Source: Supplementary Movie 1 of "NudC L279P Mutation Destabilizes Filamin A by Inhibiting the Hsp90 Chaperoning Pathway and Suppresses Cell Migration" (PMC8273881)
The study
The authors use cultured mammalian cells to ask whether NudC, and a version of it carrying the L279P mutation, have a role in the stability of the actin cross-linking protein filamin A, in actin organisation and in cell migration.

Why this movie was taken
It is the control in a set of three live-cell tracking movies of RPE-1 cells stably expressing GFP alone, GFP-NudC or GFP-NudC-L279P. This one is the GFP-alone line ("GFP-Ctrl"). Green is GFP not fused to NudC; it marks the cells and does not report any activity. Single panel, filmed on a confocal microscope. The methods give one image every 5 s for 700 cycles; this file has 77 frames, and the printed clock runs from 0:00:00.827 to 0:54:06.580, so about 43 s per frame on average. A scale bar is at bottom right, but its value is not clearly legible. Individual cells were later tracked in Imaris for distance and velocity.

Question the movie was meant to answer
How do individual control cells move over about an hour: which ones change position or shape, how far, and in what directions?

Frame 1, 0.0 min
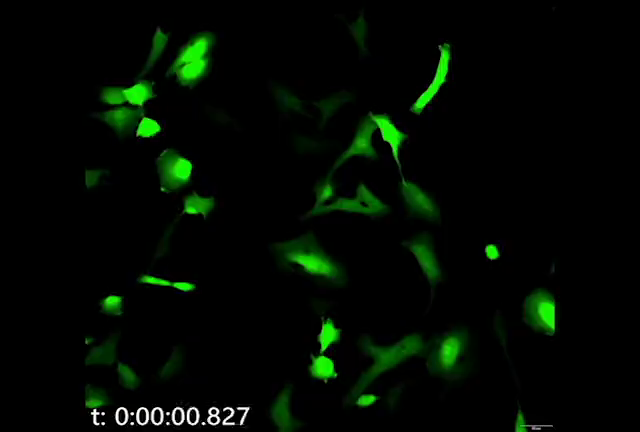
These are RPE-1 cells, human retinal pigment epithelial cells that, when sparse, crawl singly over the dish. In such cells, actin polymerisation generally pushes a lamellipodium forward, adhesions grip the substrate, and myosin II contracts the body and pulls in the rear. Filamin A cross-links actin and couples it to integrins, so losing it could weaken that cycle, although in other cells filamin A loss alone had little effect on migration, whereas losing filamins A and B together impaired spreading and the start of movement (PMC2773003). The study asks whether NudC keeps filamin A stable; this GFP-only line gives the baseline motility against which GFP-NudC and the L279P mutant will be judged.

Free GFP diffuses through cytoplasm and nucleus, so it outlines the cells without reporting actin or NudC. Its brightness varies widely between neighbours, probably reflecting both expression level and cell thickness: the thick perinuclear body outshines the thin, spread margin in several broad cells.

The cells are subconfluent, with free edges and open space to enter, though some touch in pairs or small clusters. Their shapes suggest different phases of adhesion and contraction: some are broadly spread, some are spindles or trail a thin process that may be a retracting tail, and a few are compact and bright, perhaps weakly attached, contracted or dividing. One frame shows polarity in many cells, but not yet which ones move or which way.

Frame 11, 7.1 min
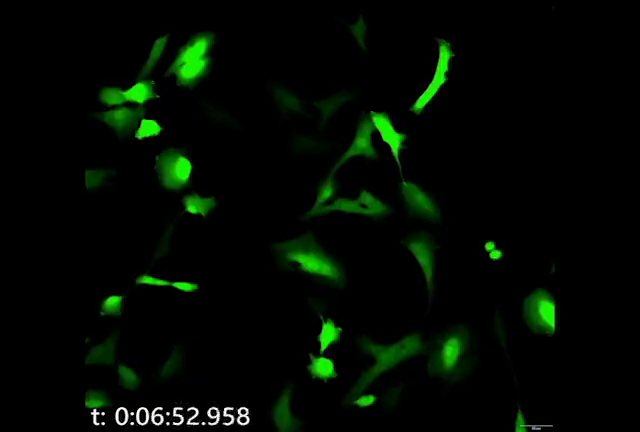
One small, compact RPE-1 cell, isolated near the edge of the field, completes most of cytokinesis. It is a single body at the start, notched by 0:52, dumbbell-shaped by 1:44 and two round daughters by about 3:30 to 4:20, so it was already leaving mitosis when filming began. An actomyosin ring, tightened by RhoA-driven myosin II, probably cut the furrow. Free GFP cannot show the ring, and a thin midbody bridge could remain too dim to see. The daughters stay round, so they have not yet respread.

Elsewhere the cells remodel their edges more than they travel. The long curved cell puts out small protrusions along its outer side, while the arm of the angular cell in the central cluster shortens. The tailed cell below that cluster broadens at its wide end and tapers more evenly into its tail, perhaps as contraction shifts cytoplasm. Most cell bodies have hardly moved, suggesting that adhesions still hold them.

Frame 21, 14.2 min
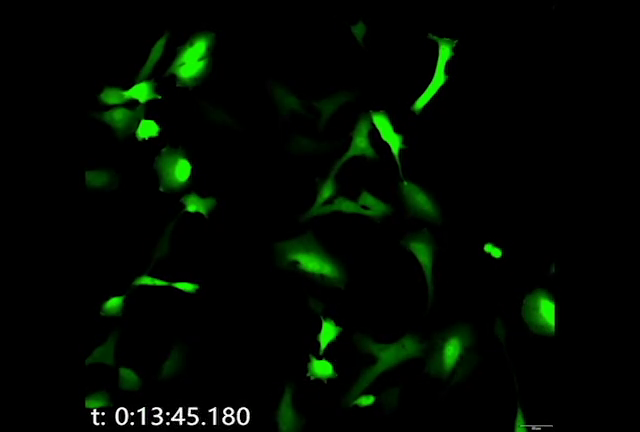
The two newborn daughters draw back together after cleavage. They are furthest apart around 4 to 7 min, press together gradually from about 7 min, and by 11:10 share a contact with a waist still between them, which persists at 13:45. A midbody bridge and renewed cell-cell adhesion probably hold them. Passive drift of weakly attached cells could also close the gap, and furrow regression is less likely but not excluded. Neither has visibly flattened, so substrate adhesion is still recovering.

The long curved cell now commits protrusion to one end: its upper tip widens into a fan with two pointed corners, while its lower end stays put. This suggests local Rac/Arp2/3-driven actin growth at a forming front, without rear release yet. The tailed cell similarly pushes its broad end forward while its tail remains extended. A cell cut by the side border of the field fills the gap between two thin prongs into one rounded, advancing margin. The faint cell at the top of the field draws in from both ends and loses more than a quarter of its outline, which fits retraction or the start of mitotic rounding.

Most other cell bodies stay in place, so control motility here is still mainly edge remodelling.

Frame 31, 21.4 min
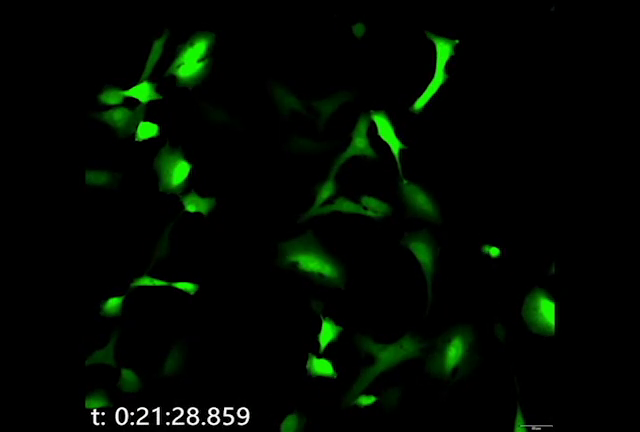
Loss of adhesion now reshapes one RPE-1 cell faster than crawling does. The spindle cell at the lower edge holds its long process until 15:28, then by 16:19 has collapsed into a compact body. So fast a recoil suggests that adhesions gave way and stored actomyosin tension pulled the process in; entry into mitosis would usually round a cell more gradually. The faint cell at the top shows that slower course: it shrinks steadily into a small disc while a fine process shortens beside it, probably mitotic rounding, though plain contraction is possible. The angular cell in the central cluster rounds off its corners.

One newborn daughter dims between about 17:00 and 18:54 while its sister stays bright. It has probably tilted out of the confocal plane, consistent with weak attachment, though GFP leakage from a dying cell is possible. The persisting asymmetry gives no support to furrow regression.

The lower cell of the spiky pair in the lower cluster absorbs its spikes into a smoother, polygonal margin. The long curved cell advances its fan slightly, but its rear remains anchored, so protrusion still has not become translocation.

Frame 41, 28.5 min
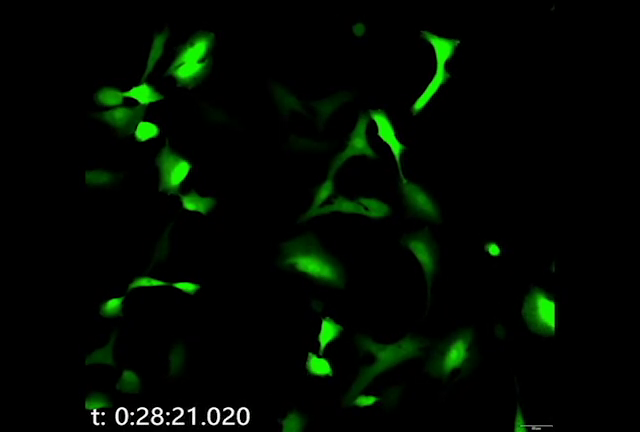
The long curved RPE-1 cell is being stretched rather than carried forward: its upper fan widens as one corner extends, its middle narrows, and its lower tip stays put or creeps slightly outward. Adhesions probably hold both ends while actin-driven protrusion spreads the front, so rear release still limits travel.

Other cells trade local protrusion against retraction. In the broad cell below the upper-left cluster, the thin, dim margin draws in between pointed corners around the bright, probably perinuclear body, as expected when contractile tension pulls on edges held at discrete adhesions. The lower cell of the spiky pair gradually withdraws its outer corner, while the collapsed spindle cell at the lower edge becomes rounder and keeps or sends out fine points, suggesting that it begins to respread. The tailed cell extends its broad end only slightly and keeps its tail.

Two faint cells are now small, smooth discs: the one at the top of the field, and another just above the spiky pair, which has drawn in a broad, triangular outline since the start. Both fit mitotic rounding, but neither has yet divided.

The dim newborn daughter now lies mostly behind or against its bright sister, which favours tilting of a loosely attached pair but does not exclude dye leakage or death. Neither daughter spreads, and most cell bodies hold position.

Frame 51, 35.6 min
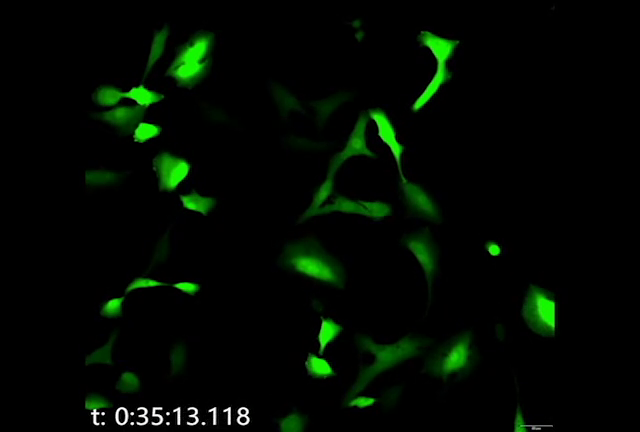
A second RPE-1 cell divides: the faint cell at the top of the field is still one small disc at 30:55, but two small bodies by about 32:40, so its slow shortening into a disc was probably mitotic rounding. By 35:13 the upper daughter has a fine sideways point, perhaps a retraction fibre or early respreading. The other faint cell, just above the spiky pair, stays rounded.

The broad cell below the upper-left cluster keeps its upper spike until about 32:40, then loses it by 33:30 and also draws in its lower corner. Its opposite side margin then bulges outward and roughens. Adhesion release under tension probably freed the spike, and new actin protrusion, or blebbing, could explain the bulge. The bright cell above it becomes more angular as its edge spreads.

The long curved cell's lower tip creeps slightly toward its fan, a first hint of rear release. The spindle at the upper-left cluster pushes its free end outward while the tail it keeps on the cluster thins. The tailed cell and most others hold position.

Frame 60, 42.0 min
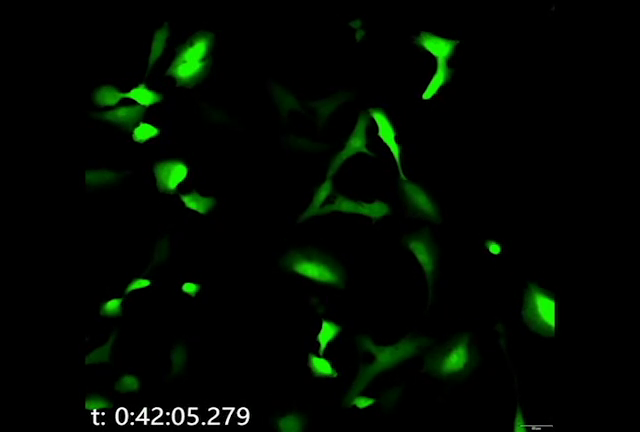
A third RPE-1 cell divides: the faint rounded cell just above the spiky pair lengthens by about 37 min, is two-lobed at 38:39 and is two small bodies by 42 min, one pinching away from the other along the long axis. Its signal is weak, but the slow rounding before it makes division the likeliest reading.

Stored tension is released when the thin link between two cells in the lower-left group breaks. The link thins until it is barely detectable at 38:39; by 39:30 it is gone and both cells have pulled in their facing processes. The right-hand cell becomes compact and then barely changes, while the other stays tethered on its far side to a third cell. Recoil on both sides suggests that actomyosin was pulling against a shared attachment. This could be touching tails, or a late midbody bridge if they are sisters, since their origin is not visible.

The long curved cell now clearly shortens from its rear. Its lower tip retracts from about 36 min, and faster after 39:30, while the fan holds its ground and widens slightly at its left corner. Adhesion loss and myosin II contraction probably drive this.

One cell does crawl: the spindle beside the upper-left cluster moves its body outward, and by 42 min its tail has come away from the cluster. The broad cell below that cluster draws in its upper margin and rounds up, so its earlier bulge did not become a lasting front. Most other cell bodies stay put.

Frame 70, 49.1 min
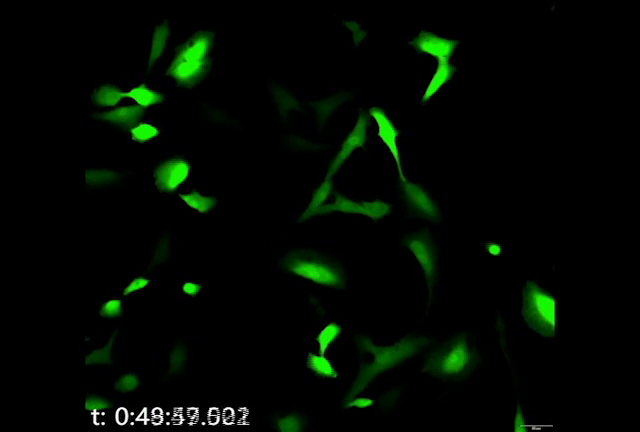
The second pair of newborn daughters, at the top of the field, now respreads. Each small body widens and becomes angular, with fine points on the outer sides, so substrate adhesion and actin-driven protrusion are probably returning within about 15 minutes of division. The faint third pair above the spiky pair also lengthens, each sister drawing out a point on the side away from the other. The earliest pair lags: the bright sister stays round, and its dim partner has almost vanished at 47 to 48 min, so tilting, leakage and death all remain possible.

The long curved cell stalls in its rear release. Its lower tip narrows to a point and creeps slightly back outward rather than retracting further, while its rear half broadens, its neck stays dim and thin, and its fan's left corner reaches outward. By about 49 min a small gap begins to open at the outer side of the neck. Remaining or renewed adhesions probably hold the tip against contraction. The neck raises the possibility of two joined cells, which free GFP cannot settle.

Elsewhere, contraction trims shapes: the upper cell of the spiky pair loses its upper corner between 45.6 and 47.0 min but keeps its stalk to its neighbour, and the upper-left cell of the central triangle withdraws its side spike. Most cell bodies barely move.

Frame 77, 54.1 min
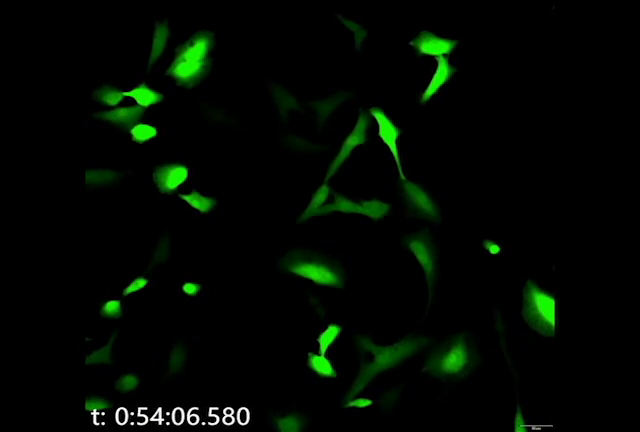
The first pair of newborn daughters still holds together: the dim sister, almost lost earlier, reappears from about 50 min as a small, still faint body on the outer side of its bright partner. Such waning and return favours tilting or overlap over leakage or death. Both remain small, so this pair still lags in respreading, while the pair at the top of the field each extends a longer outward point as adhesion and actin-driven protrusion continue.

The neck of the long curved cell thins to a narrow contact as the gap on its outer side widens, leaving the fan with a nearly complete lower margin. This strengthens the two-cell reading: its earlier "rear release" may have been a neighbour contracting against a shared junction. The lower tip hardly moves, creeping outward at most.

The broad cell below the upper-left cluster roughens its lower margin, perhaps by blebbing or small protrusions. Across 54 min, these control cells mainly remodel edges, retract processes or divide, and few bodies travel far; the spindle that left the upper-left cluster is a clear exception, and it now stands free of it.

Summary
RPE-1 cells change shape through a balance of actin-driven protrusion, substrate adhesion and myosin II contraction. Free GFP shows only the resulting outlines; the molecular steps are inferred. In these control cells adhesion mostly wins: edges remodel while bodies stay near their starting places.

Three cells divide. One compact cell cleaves by about 3.5 to 4 min, and its daughters stay round and together to the end. The faint cell at the top rounds by about 28 min, becomes two bodies by about 33 min, and its daughters respread from the mid-40s. A fainter cell above the spiky pair rounds by about 30 min and is two-lobed by 38:39, and its daughters lengthen from the mid-40s. Processes also fail abruptly. A spindle cell at the lower edge collapses between 15:28 and 16:19, and a link between two cells fades by 38:39 and is gone by 39:30, with recoil on both sides. The long curved "cell" widens at one end from about 7 to 10 min, shortens at the other around 36–44 min, and narrows to a thin contact by 54 min, so it is probably two cells, perhaps late-separating sisters.

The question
The movie answers partly. Most control cells change shape but their bodies shift little: across 21 cells that could be followed, the median net shift is about 0.15 of the scale bar's length and the largest about 0.35, mostly well below a cell length and with no strong shared direction. The clearest changes are in the upper and lower parts of the long curved body (0.0, 28.5, 42.0 and 54.1 min): the upper part spreads sideways, while the lower tip retracts toward it by about 0.4 of the bar between 35 and 42 min. The spindle beside the upper-left cluster is the clearest crawler: it first draws in its free end, then from about 14 min moves outward by about 0.4 of the bar and frees its tail by 42 min. A cell at the side border advances its margin by about 0.4 of the bar, mostly before 32 min. The linked pair recoils apart (28.5 versus 42.0 min), and the spindle cell shortens toward the lower edge (14.2 versus 28.5 min). I cannot give distances in micrometres because the scale bar value is unreadable. Divisions and recoils should be separated from crawling. This control alone says nothing about NudC or L279P.

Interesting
First, the daughters at the top extend points toward the places their mother's tips occupied (0.0 versus 54.1 min). The upper daughter's point ends almost exactly where the mother's thin process ended; the lower one stops a little short. In other cells, retraction fibres and lasting integrin adhesions carry a memory of the mother's outline and guide respreading (PMC7614879), so that is a likely cause here. I am fairly sure of the overlap, less of the cause. Imaging a membrane marker with an integrin or talin reporter through mitosis, on micropatterns, would test it.

Second, the first daughters remain round for about 50 min, while the top pair respreads within about 15 min and the third pair starts to lengthen within about 10. Adhesion recovery may vary between cells, or the first pair may be unhealthy or loosely attached. The difference is clear, but rests on three pairs. Z-stacks, a viability dye and paxillin imaging would help.

Third, the third division is easy to overlook because its signal is so weak: a slow rounding, then two lobes along one axis, then two bodies that elongate away from each other. I am fairly confident that it is a division. A histone marker would confirm it and show whether divisions bias the tracking.

